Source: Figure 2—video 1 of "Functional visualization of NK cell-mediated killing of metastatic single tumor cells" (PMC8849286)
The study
The authors combine whole-body bioluminescence imaging with intravital two-photon microscopy and genetically encoded biosensors to study how NK cells behave in the lung and how they deal with tumour cells arriving through the blood.

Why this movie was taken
It is part of the basic description of NK cells in the lung; no tumour cell injection is mentioned for this figure. The mouse is an NK-tdTomato reporter (Ncr1-iCre crossed with a tdTomato reporter), in which NCR1+ cells, mainly NK cells, express tdTomato (magenta). Fluorescent tomato lectin (DyLight 488, green) was injected intravenously to stain endothelial cells. The left lung lobe of the anaesthetised, ventilated mouse was exposed and held by a vacuum-stabilised imaging window. Single panel; a white arrow, where present, marks an NK cell. The printed clock runs from 0m00s to 7m21s; the frame interval is not stated for this movie. Scale bar 20 µm.

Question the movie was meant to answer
How do NK cells behave over time in relation to the lectin-stained vessels of the lung?

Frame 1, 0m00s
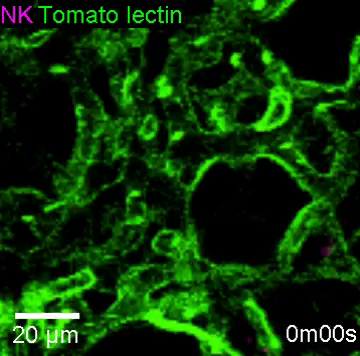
This is the gas-exchange region of a living mouse lung, where air-filled alveoli are wrapped in a dense capillary mesh. Intravenous lectin binds sugars on the luminal endothelial surface, so it outlines the vessels. Rings and paired walls roughly 6–10 µm across are probably capillaries cut across or lengthwise, while the largest unstained spaces, one nearly 40 µm wide and bordered by thin stained septa, are most likely alveoli. Some smaller unstained gaps could instead be vessel lumens, since plasma and red cells carry no label here. The compact bright spots may be capillary segments grazed by the optical plane or lectin-binding blood cells; one frame cannot separate these.

NK cells reach the lung through the blood. Lung capillaries are about as narrow as a lymphocyte, so in general a passing leukocyte must deform, and it can be slowed by squeezing or by adhesion to endothelium. The movie asks whether NK cells flow through, stall, crawl along the wall or leave the vessel.

At the start, the endothelial network is well outlined, but no clearly defined NK cell occupies this plane. Only faint tdTomato traces appear, the clearest near the stained wall beside the large alveolus, possibly an NK cell mostly out of focus. Nothing can yet be said about movement.

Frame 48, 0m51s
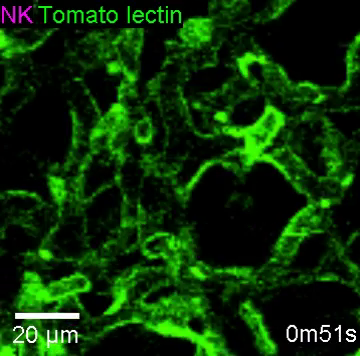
The lung's blood compartment is moving while its vascular scaffold stays in place. Alveolar walls and most capillary outlines persist, but compact lectin-bright bodies come and go at new sites within about 10 s. This favours the earlier idea that many are lectin-binding blood cells or platelet clumps carried through the capillaries, although breathing-related focus shifts must add to the turnover.

The bright-rimmed profile above the large alveolus, which I first took for a capillary, lengthens, broadens at its base, then tilts and reaches the alveolar wall by 51 s. That exceeds the slight tissue drift, so it may be a tdTomato-negative leukocyte crawling and deforming, though a vessel shifting in depth is possible.

The faint tdTomato trace beside the alveolus flickers but keeps returning to nearly the same place until 48 s, as patches no more than 3–5 µm across that change shape; it is absent at 51 s. If it is an NK cell grazed by the imaging plane, it is being held there far longer than free flow would allow, while its edge moves in and out of focus. No NK cell is clearly resolved at 51 s.

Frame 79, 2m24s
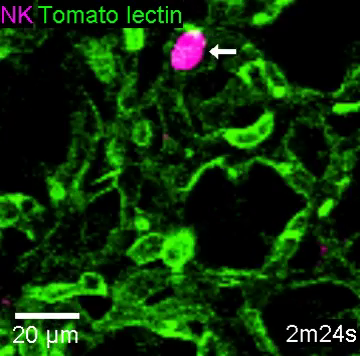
An NK cell has now arrived and stopped in the capillary bed. It is absent at 51 s but fully in plane by 54 s, where a round lectin-bright body had just been. So abrupt an arrival suggests delivery by blood flow, although entry from another depth is possible. It then keeps its place for about four frames. The printed clock skips from 1m00s to 2m03s within that time, but the NK cell, a ring-shaped lectin-bright cell caught at the alveolar edge and the fleeting blood elements change no more across the skip than between neighbouring 3 s frames. The skip is therefore probably a labelling jump, and this is one cell that stayed put for some 10 s.

From 2m06s it shifts about 4 µm in 18 s, against a nearly stationary scaffold, and its oval body elongates and then rounds slightly. That is far slower than free flow and fits adhesive crawling or slow squeezing along a capillary. Lectin signal overlaps its trailing pole, perhaps marking endothelial contact or lectin on its surface. Its position inside the lumen is likely, not proven.

The bright-rimmed profile leaves the alveolar wall and bends into a crescent, strengthening the case for a crawling tdTomato-negative leukocyte.

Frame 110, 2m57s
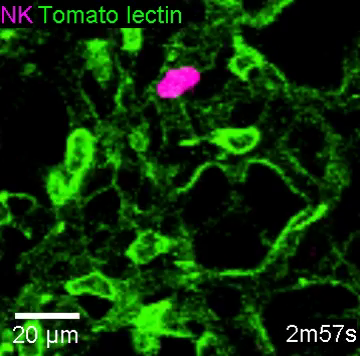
The NK cell is crawling through the capillary bed. It covers 10–11 µm in 33 s, about one body length at roughly 19 µm/min, and moves somewhat faster after 2m39s, while the alveolar walls shift only about 1 µm. This sustained, one-way travel fits adhesive, actin-driven migration, although blood flow may be helping to push it. Its leading pole narrows by 2m33s, then the body lengthens and swings its long axis, probably to fit a bend or branch in the vessel.

The lectin overlap at its trailing pole is lost as it advances, so that signal was probably endothelium or a neighbouring body, not label carried on the NK cell. Lectin-bright bodies appear at its vacated site from 2m45s, which supports an intravascular path without proving it.

The crescent-shaped, tdTomato-negative cell shifts a few micrometres and becomes compact with a tapered end, as a crawling leukocyte would. A similar bright-rimmed profile appears abruptly at 2m57s, possibly another cell newly lodged from the blood.

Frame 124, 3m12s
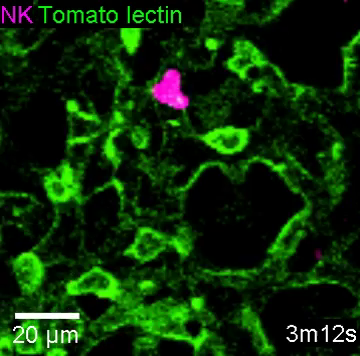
The NK cell has largely stopped advancing and is changing shape where it sits. Until 3m03s it stays oval and almost in place. It then rounds up, and by 3m09s one pole has retracted while two lobes extend at an angle to its old axis, a form still held at 3m12s. Its centre shifts only 3–4 µm, much of that from reshaping. This suggests a crawling lymphocyte pausing with competing protrusions, perhaps at a capillary branch, though walls pressing on it could also mould it.

Lectin-bright bodies flicker on either side of it, so blood elements probably still pass through neighbouring channels and the cell resists that flow.

An elongated bright-rimmed profile, probably the one I called newly lodged, is gone by 3m00s and was more likely in transit. Another appears farther along that alveolar border at 3m00s and stays. The tdTomato-negative cell above the large alveolus moves 2–3 µm toward its tapered end, consistent with slow crawling.

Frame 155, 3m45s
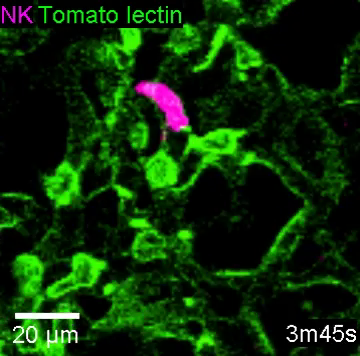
The NK cell ends its pause by giving up one protrusion and stretching between the other two. Its lobed body streamlines by 3m21s as the lobe at its far end retracts. The remaining poles extend in opposite directions, until by 3m45s it is a curved sausage about 20 µm long and 5–6 µm wide. One pole barely moves after 3m27s while the other gains only 2–3 µm toward the bright-rimmed, tdTomato-negative cell. Its centre shifts about 4 µm, so this is mostly reshaping. The smooth curve suggests a lymphocyte moulded along a capillary bend, perhaps straddling a branch.

Lectin signal runs along and over it at 3m33s–3m39s, then clears. At 3m42s, just as it clears, a round lectin-bright cell appears beyond the NK cell with a thin tail pointing back toward it, and it is still there at 3m45s. Probably a blood element squeezed past in the same or an overlapping capillary, and this may be that cell, which favours an intravascular position without proving it.

The tdTomato-negative cell beyond the NK cell grows extra pointed processes, and another, farther away, changes from a triangle to a two-lobed form, both consistent with crawling leukocytes.

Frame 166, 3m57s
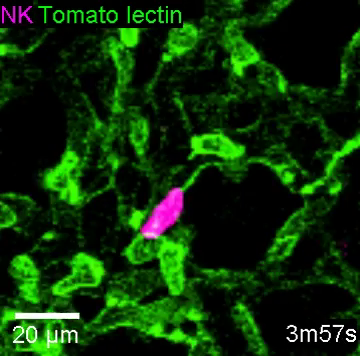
The NK cell breaks out of its stall and slides rapidly down the capillary bed, probably because adhesion gave way and blood flow carried it. Up to 3m51s it mainly draws in its rear pole and turns its front by about 5 µm. It then jumps about 20 µm by 3m54s and 12 µm more by 3m57s while the alveolar walls barely shift. At 4–7 µm/s, this is far too fast for lymphocyte crawling, yet its 18 µm spindle shape suggests continued squeezing.

The round lectin-bright cell beyond it had only paused: it is gone by 3m48s, when a similar cell appears about 20 µm farther along. The NK cell crosses its vacated site and ends just behind that second cell, which has stayed and elongated. A shared route strengthens the case for an intravascular position. The lectin overlap at 3m54s is brief, probably a blood element alongside.

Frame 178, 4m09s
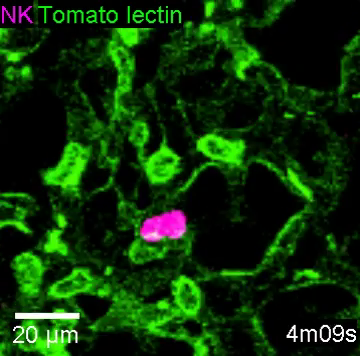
The NK cell has caught again after its rapid slide and is rounding up where it stopped. From 3m57s its front pole stays within 1–2 µm of its position while its rear pole draws in by about 7 µm. The spindle therefore shortens from 18 to about 14 µm, widens, turns its long axis and becomes faintly two-lobed by 4m09s. Its centre moves only about 4 µm in 12 s, so renewed adhesion or a tight passage is probably holding its front, perhaps at a branch. Lectin overlaps that front pole throughout, beside a stained profile that hardly moves. Unlike the brief earlier overlaps, this more likely marks endothelial contact.

Blood flow evidently continues nearby. The elongated lectin-bright cell just ahead moves on by about 10 µm by 4m03s, too fast for ordinary crawling, then stalls as an oval. A similar cell with a thin tail appears at 4m09s, about 19 µm behind the NK cell, probably on the same route. The triangular tdTomato-negative cell keeps reshaping without travelling far.

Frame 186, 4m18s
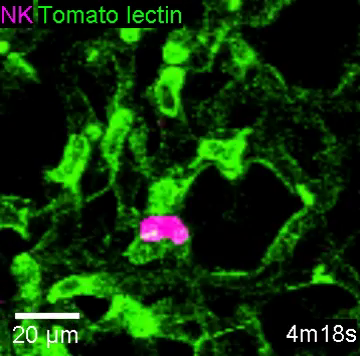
The NK cell stays lodged while the bloodstream keeps delivering cells behind it. Its lectin-overlapped front pole holds its position and its centre shifts only about 1 µm in 9 s. The opposite lobe swings down by 3–4 µm, bending the 15 µm body into a kidney shape. The overlap has now lasted more than 20 s, which fits a stable endothelial contact, and the bending may be a search for another path or moulding by the vessel.

The tailed lectin-bright cell loses its tail and moves about 10 µm toward the NK cell, accelerating until it abuts it by 4m18s. At about 1 µm/s, it is probably pushed by flow along a narrow, shared capillary that the NK cell partly blocks. Upstream, two more lectin-bright cells appear by 4m18s between thin parallel walls that looked empty at 4m15s, suggesting that this lane is a capillary lumen.

Ahead, the oval cell is gone by 4m12s, so flow continues there. Above the large alveolus, the tdTomato-negative cell extends a blunt lobe and a pointed process without travelling.

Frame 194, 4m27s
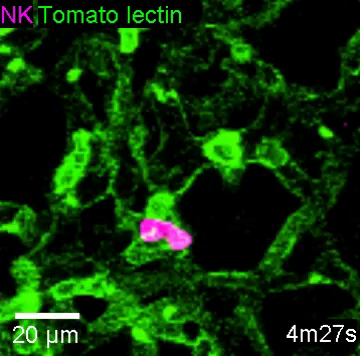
The NK cell stays wedged, and its body now stretches between an anchored pole and a still-active one. The lectin-overlapped pole holds its place while the opposite lobe slides another 2 µm or so along the edge of the large alveolus. A waist forms between them, turning the kidney shape into a two-lobed body about 16 µm long. The overlap has now lasted 30 s, which strengthens the case for stable endothelial contact. The waist could be a cell bent over a capillary branch or post, or opposing protrusions pulling against the anchor.

The lectin-bright cell behind closes in by 2–3 µm and becomes compact, but does not pass, which supports a partly blocked capillary. Of the two cells upstream, the lower is gone by 4m21s and the upper by 4m27s. Other bright bodies appear briefly beside the NK cell, so blood probably detours through neighbouring channels.

Above the large alveolus, the tdTomato-negative cell draws in its side processes and rounds up in place, like a leukocyte reshaping while attached.

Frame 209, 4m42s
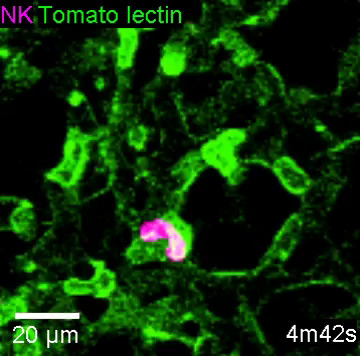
The NK cell keeps one pole anchored while bending the rest of its body into a hook. From 4m33s its free limb turns and extends about 4 µm along the edge of the large alveolus, curving around a stained profile that stays in place. The cell is probably wrapping a capillary post or branch, either by active protrusion or by moulding.

The lectin-bright cell behind it stretches at 4m33s, and by 4m36s a lectin-bright crescent lies along the NK cell's outer flank. The follower has probably squeezed alongside, so the NK cell slows traffic without fully sealing the channel. Lectin overlap spreads over most of the free limb beside the crescent, probably from the follower, while the older overlap persists along the edge of the anchored pole that faces the stained profile. That patch has now lasted about 45 s, which still fits stable endothelial contact there, though a stationary blood cell could give the same overlap.

At the alveolar border, a bright-rimmed cell appears about 8 µm farther along by 4m30s, then stays, probably newly lodged. The tdTomato-negative cell above the alveolus re-extends lobes while attached.

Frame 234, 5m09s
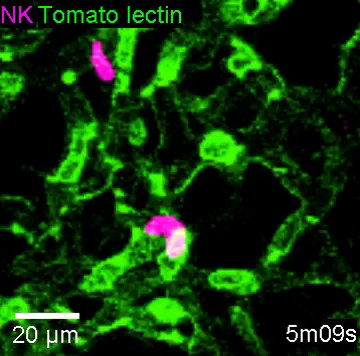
A second NK cell has reached the capillary bed and stopped. Faint tdTomato traces at 4m51s and 4m54s may be it passing slightly out of focus; by 4m57s a sharp oval sits about 15 µm from the later trace. That is about 5 µm/s if it is the same cell, so probably delivery by flow. Over the next 12 s it shifts back and forth by up to 3 µm but ends within 2 µm of where it stopped, while stretching from 11 to 13 µm and bending, with one pole against a stained profile. Adhesion or a tight fit could hold it; the unstained space beside it could be lumen or air.

The first NK cell keeps its hook almost unchanged, shortening by only about 2 µm at one pole, so its arrest is stable. The lectin-bright crescent on its flank shrinks as a rimmed body emerges beyond its limb, supporting slow passage by the follower.

The two-lobed tdTomato-negative cell elongates and advances about 7 µm toward this NK cell, consistent with crawling. A bright-rimmed cell leaves the alveolar border by 4m51s, so its lodging was temporary.

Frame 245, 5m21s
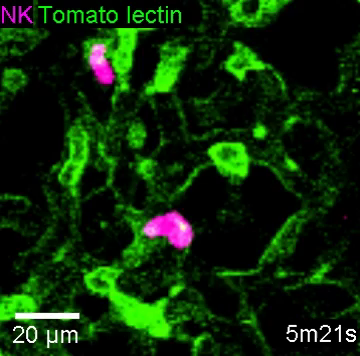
The lectin-bright follower finally squeezes past the first NK cell and leaves, so the lodged NK cell delays blood traffic without blocking it. The follower's rimmed body emerges beyond the NK cell's free limb by 5m12s and lengthens. At 5m18s its narrow tail still reaches the limb, and by 5m21s it has left the passage, perhaps to join the bright bodies farther along. Lectin overlap retreats to the limb tip and leaves with it, so that overlap was probably the follower and not endothelial contact.

Another lectin-bright body reaches the bend at 5m15s and becomes a thin arc along the NK cell's outer flank by 5m18s, probably a second blood element squeezing through. The limb, no longer crowded, shortens by about 3 µm and broadens while the opposite pole stays put; this could be elastic recoil or active retraction.

The second NK cell also stays lodged, shifting only about 1 µm; lectin appears at one pole from 5m18s, perhaps a cell arriving against it. The tdTomato-negative cell above the large alveolus reshapes and advances 4–5 µm, consistent with crawling.

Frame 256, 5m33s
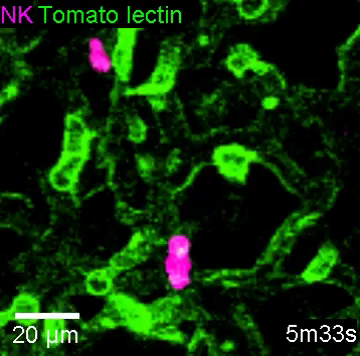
The first NK cell frees its anchored pole and slips around the bend, then catches again a short way on. By 5m24s its free limb has advanced about 3 µm while the opposite pole hardly moves. By 5m27s that pole has let go and both ends have shifted about 8 µm, turning the hook into an upright body 16–17 µm long while the large alveolus's wall stays nearly still. At over 2 µm/s this is too fast for ordinary crawling, so adhesion probably failed and flow pushed the cell around a curved capillary, with the limb leading. It then moves only 1–2 µm in 6 s and stays slightly waisted, suggesting a new tight fit or adhesion. Stop-and-slip now looks like a recurring pattern.

The second NK cell stays lodged. Lectin is gone from its pole by 5m24s, favouring a transient neighbour. A lectin-bright cell appears abruptly beyond the large alveolus at 5m24s and stays, probably newly lodged. The tdTomato-negative cell above this alveolus mainly reshapes in place.

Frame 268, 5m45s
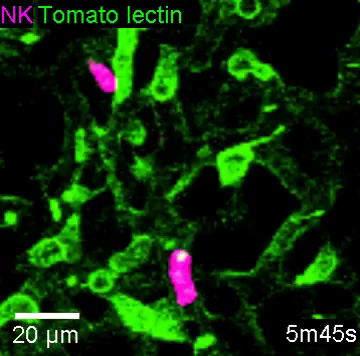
Both NK cells are now creeping along the vessel bed, in contrast to the fast slip just before. The first shifts about 5 µm in 12 s in even steps past nearly stationary walls, staying 17–18 µm long as it bends. At roughly 25 µm/min, this resembles its earlier crawling, although flow-assisted slow squeezing remains possible. The second NK cell, previously lodged, advances 6–7 µm beside an elongated lectin-bright profile. Its tdTomato signal shrinks and dims at 5m42s, then recovers, so it probably left focus briefly.

Cells without tdTomato also stop and slip. Beyond the second NK cell, a 25 µm two-compartment body stays until 5m42s and is gone at 5m45s, when a rimmed body about half as long, with a dimmer tail reaching back, lies nearly 30 µm farther along. That may be one of the two compartments carried on by flow; the body was then probably two cells lodged in tandem, which weakens crawling as its only mode of movement.

A long body fills the parallel-walled lane only at 5m36s, supporting a capillary lumen. Above the large alveolus, the attached cell gains an 11 µm process within 6 s, perhaps a flow-drawn tether or a passing blood element.

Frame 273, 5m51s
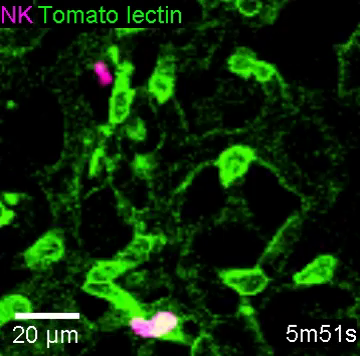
The first NK cell lets go again and slips into a neighbouring, lectin-bright channel. Until 5m48s it creeps 3–4 µm, bending its leading pole into a broad lectin-bright body. By 5m51s it has turned crosswise and its centre has moved about 14 µm. At nearly 5 µm/s this again suggests release and flow-driven carriage around a branch, not crawling. Lectin overlaps most of it, so it probably lies beside or over blood elements; contact with endothelium cannot be separated from that.

Beside it, lectin-bright cells form an angular file by 5m51s that reaches the NK cell, the rounded one flattening at a sharp bend, as deformable cells crowding through a shared capillary would. Part of the broad lectin-bright body may have been pushed into that file; which end is upstream cannot be told.

The second NK cell moves only 1–2 µm while its tdTomato profile shrinks, probably leaving focus, and its elongated neighbour slides about 6 µm past it. A triangular cell appears below the large alveolus at 5m51s, probably delivered by flow. The attached cell's 11 µm process is gone by 5m48s, favouring a passing blood element over a lasting tether.

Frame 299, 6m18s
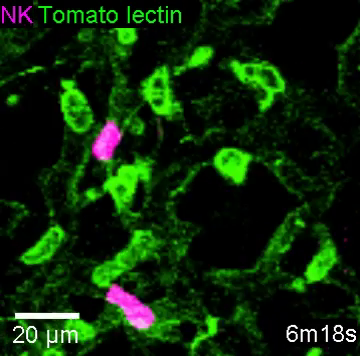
The second NK cell lets go and follows a lectin-bright cell down what looks like a shared capillary. It stays within 1–2 µm until 6m09s, its tdTomato profile shrinking and growing as it probably drifts in and out of focus behind its elongated neighbour. It then shifts about 11 µm by 6m12s, with lectin over its leading pole, and another 11 µm by 6m18s, taking the site that neighbour has just vacated. At 2–4 µm/s this fits flow-driven slipping, so stop-and-slip is not peculiar to one cell.

The first NK cell straightens out in its new channel. By 5m54s one pole has moved about 8 µm into space just cleared by the nearest cell of the angular file while the other shifts less than 2 µm, so the body lengthens from about 15 to 18 µm. This is extension, or a part of the cell coming into focus. It then creeps 4–5 µm toward that same pole over 24 s, a lectin-bright body waiting against it, which suggests a tight fit or renewed adhesion.

The triangular cell I called delivered is gone by 5m54s, so it was in transit, whereas the cell above the large alveolus still reshapes in place.

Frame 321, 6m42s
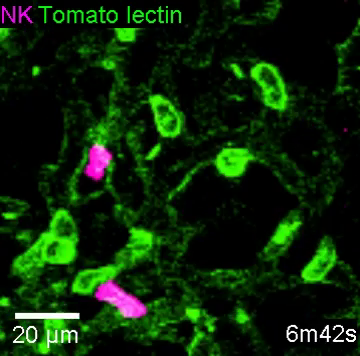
Both NK cells now creep, while a third appears only for a moment. The third is a compact tdTomato-bright oval about 13 µm long beyond the first NK cell at 6m30s, absent at 6m27s and gone by 6m33s. That fits carriage by flow, though a brief focus change is possible. Its unsmeared outline suggests that it paused while it was imaged, so some NK cells may stop for only a few seconds.

The second NK cell advances about 7 µm in 24 s (roughly 17 µm/min), shrinking, then becoming two-lobed. Lectin-bright cells beside it come and go within seconds, and overlap at 6m33s–6m36s has cleared by 6m42s. It probably holds to the wall or is wedged while neighbours pass, since it does not leave with them. The first slides only 3–4 µm, its pole moving alongside the lectin-bright body there.

Near the second NK cell, a rimmed tdTomato-negative cell covers a similar distance in steady steps and tapers, consistent with leukocyte crawling. Other lectin-bright cells accumulate in a three-part cluster below, perhaps a slow capillary junction. The cell above the large alveolus rounds up in place.

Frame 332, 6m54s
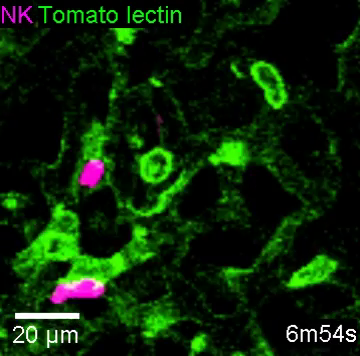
The first NK cell slips again, this time sliding along a cell that had seemed to hold it up. It stays put until 6m45s, then moves about 14 µm in 9 s, slowing as it turns to lie beside the lectin-bright body. At roughly 1.5 µm/s this is slower than its earlier slips but too fast for ordinary crawling, so flow is probably pushing it through a tight, shared space. The lectin-bright body stretches but largely stays, and overlap along the NK cell's flank at 6m54s fits close contact there.

The rimmed cell I read as crawling jumps about 14 µm by 6m45s, then catches and rounds up, so crawling cannot be its only mode of movement. A thin lectin-bright streak lies behind it at 6m51s and an arc ahead at 6m54s, perhaps a blood element squeezing past.

The second NK cell creeps about 4 µm and grows compact; lectin touches it briefly at 6m48s–6m51s, again probably a passing neighbour.

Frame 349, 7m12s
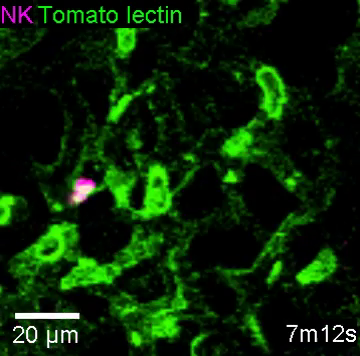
The first NK cell leaves the plane, probably by another release into flow. It creeps 3–4 µm toward its tapering pole by 7m00s, still pressed along the lectin-bright body, and the whole cell, about 16 µm long, is gone by 7m03s. A drop in focus is possible, but that body then sends a tapered end into the vacated space, as a follower in a shared channel would, and stays there.

The second NK cell keeps creeping, covering 5–6 µm in 18 s (roughly 18–20 µm/min), while its profile shrinks and lectin overlaps more of it. By 7m09s lectin wraps its flank, and by 7m12s the bright body behind it is gone and another lies beyond it. Probably the follower squeezed past, though their identity is unproven.

The rimmed tdTomato-negative cell stretches from round to about 15 µm long and advances some 8 µm, faster toward the end, which fits renewed crawling or squeezing into a narrower segment. The cell above the large alveolus only reshapes.

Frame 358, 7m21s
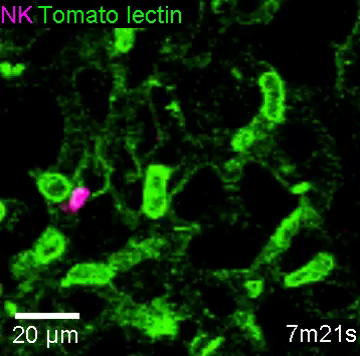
The second NK cell remains held in the capillary bed at the end of the recording, while lectin-bright cells still pass it. It barely moves until 7m18s, then advances about 3 µm by 7m21s past nearly stationary walls, so its creeping is stepwise. Its profile shortens slightly and a dim process shows at the leading pole, probably a protrusion or a part just out of focus. The lectin overlap is gone by 7m15s, which fits a passing neighbour better than lasting endothelial contact.

At 7m18s a rimmed lectin-bright cell abuts the NK cell's leading pole at the head of a three-cell file. By 7m21s that position is empty and a similar cell lies against its flank, about 8 µm away. If it is the same cell, it squeezed past opposite to the NK cell's creep, which argues against simple pushing by flow; a separate arrival is possible.

The elongated tdTomato-negative cell has stalled. A bright-rimmed body now fills the parallel-walled lane, supporting a capillary lumen. The first NK cell has not returned, consistent with release into flow.

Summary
Blood delivers leukocytes into lung capillaries about as narrow as they are, where adhesion, squeezing and flow probably compete to set their speed. The first NK cell appeared at 0m54s and stayed; the printed clock then jumps from 1m00s to 2m03s, but cells and vessels change across the jump no more than between ordinary 3 s frames, so probably no minute is missing. It crept at about 19 µm/min until 2m57s, paused and grew lobes by 3m12s, then stretched to 20 µm by 3m45s. It slid about 32 µm from 3m51s to 3m57s and stayed lodged, bent into a hook, until about 5m24s. Further slips followed at 5m27s, 5m51s and 6m45s–6m54s, and it was gone by 7m03s. A second NK cell lodged by 4m57s, crept, slipped about 22 µm between 6m09s and 6m18s, and was still creeping in steps at 7m21s. A third was seen only at 6m30s. Meanwhile lectin-bright, tdTomato-negative cells lodged, deformed and squeezed past, while the alveolar walls barely moved.

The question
The movie answers this partly. NK cells lingered in the capillary bed, alternating arrest and slow creeping (about 17–25 µm/min) with sudden slips of roughly 1.5–7 µm/s. Slow movement is shown at 2m24s–2m57s and 6m18s–6m42s, slips at 3m51s–3m57s and 6m09s–6m18s, and prolonged lodging at 4m09s–5m24s. An intravascular position is likely, because NK cells and lectin-bright cells used the same sites and passages (3m57s, 5m21s, 6m18s), and nearly all NK cells of the resting mouse lung are intravascular in other work (PMC12559431). A single plane with an unlabelled lumen cannot prove it here. No exit into tissue was identified, but the loss at 7m03s could be a focus change. Two well-followed cells cannot show how common this is.

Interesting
1. Slips began abruptly after shape changes, such as rear withdrawal at 3m51s. Adhesion may fail, or a cell may fit a passage only once reshaped. The pattern is clear, the cause uncertain. In other work, blocking LFA-1 and VLA-4 lowers the number of intravascular lung NK cells (PMC12559431), so adhesion is a plausible brake. Imaging under that blockade, or with actin inhibited, while measuring plasma flow would help separate these.

2. Many rimmed, tdTomato-negative cells bound lectin and also stopped and slipped; the one above the large alveolus reshaped there for minutes. Most are probably leukocytes, perhaps neutrophils or monocytes, so stalling may not be NK-specific; neutrophils in mouse lung capillaries are known to deform and pass slowly (PMC12126238). I am fairly confident they are blood cells, not of their type. Ly6G and CD115 labelling would identify them, and another vascular label would test whether lectin alters adhesion.

3. A lodged NK cell slowed a follower until 5m21s without sealing the channel, and at 7m21s a rimmed cell may have moved opposite to an NK cell's creep. NK cells might locally redirect capillary traffic. I am moderately sure of the delay, unsure of any opposing movement. Fast volumetric imaging with labelled red cells and plasma dextran would test both.

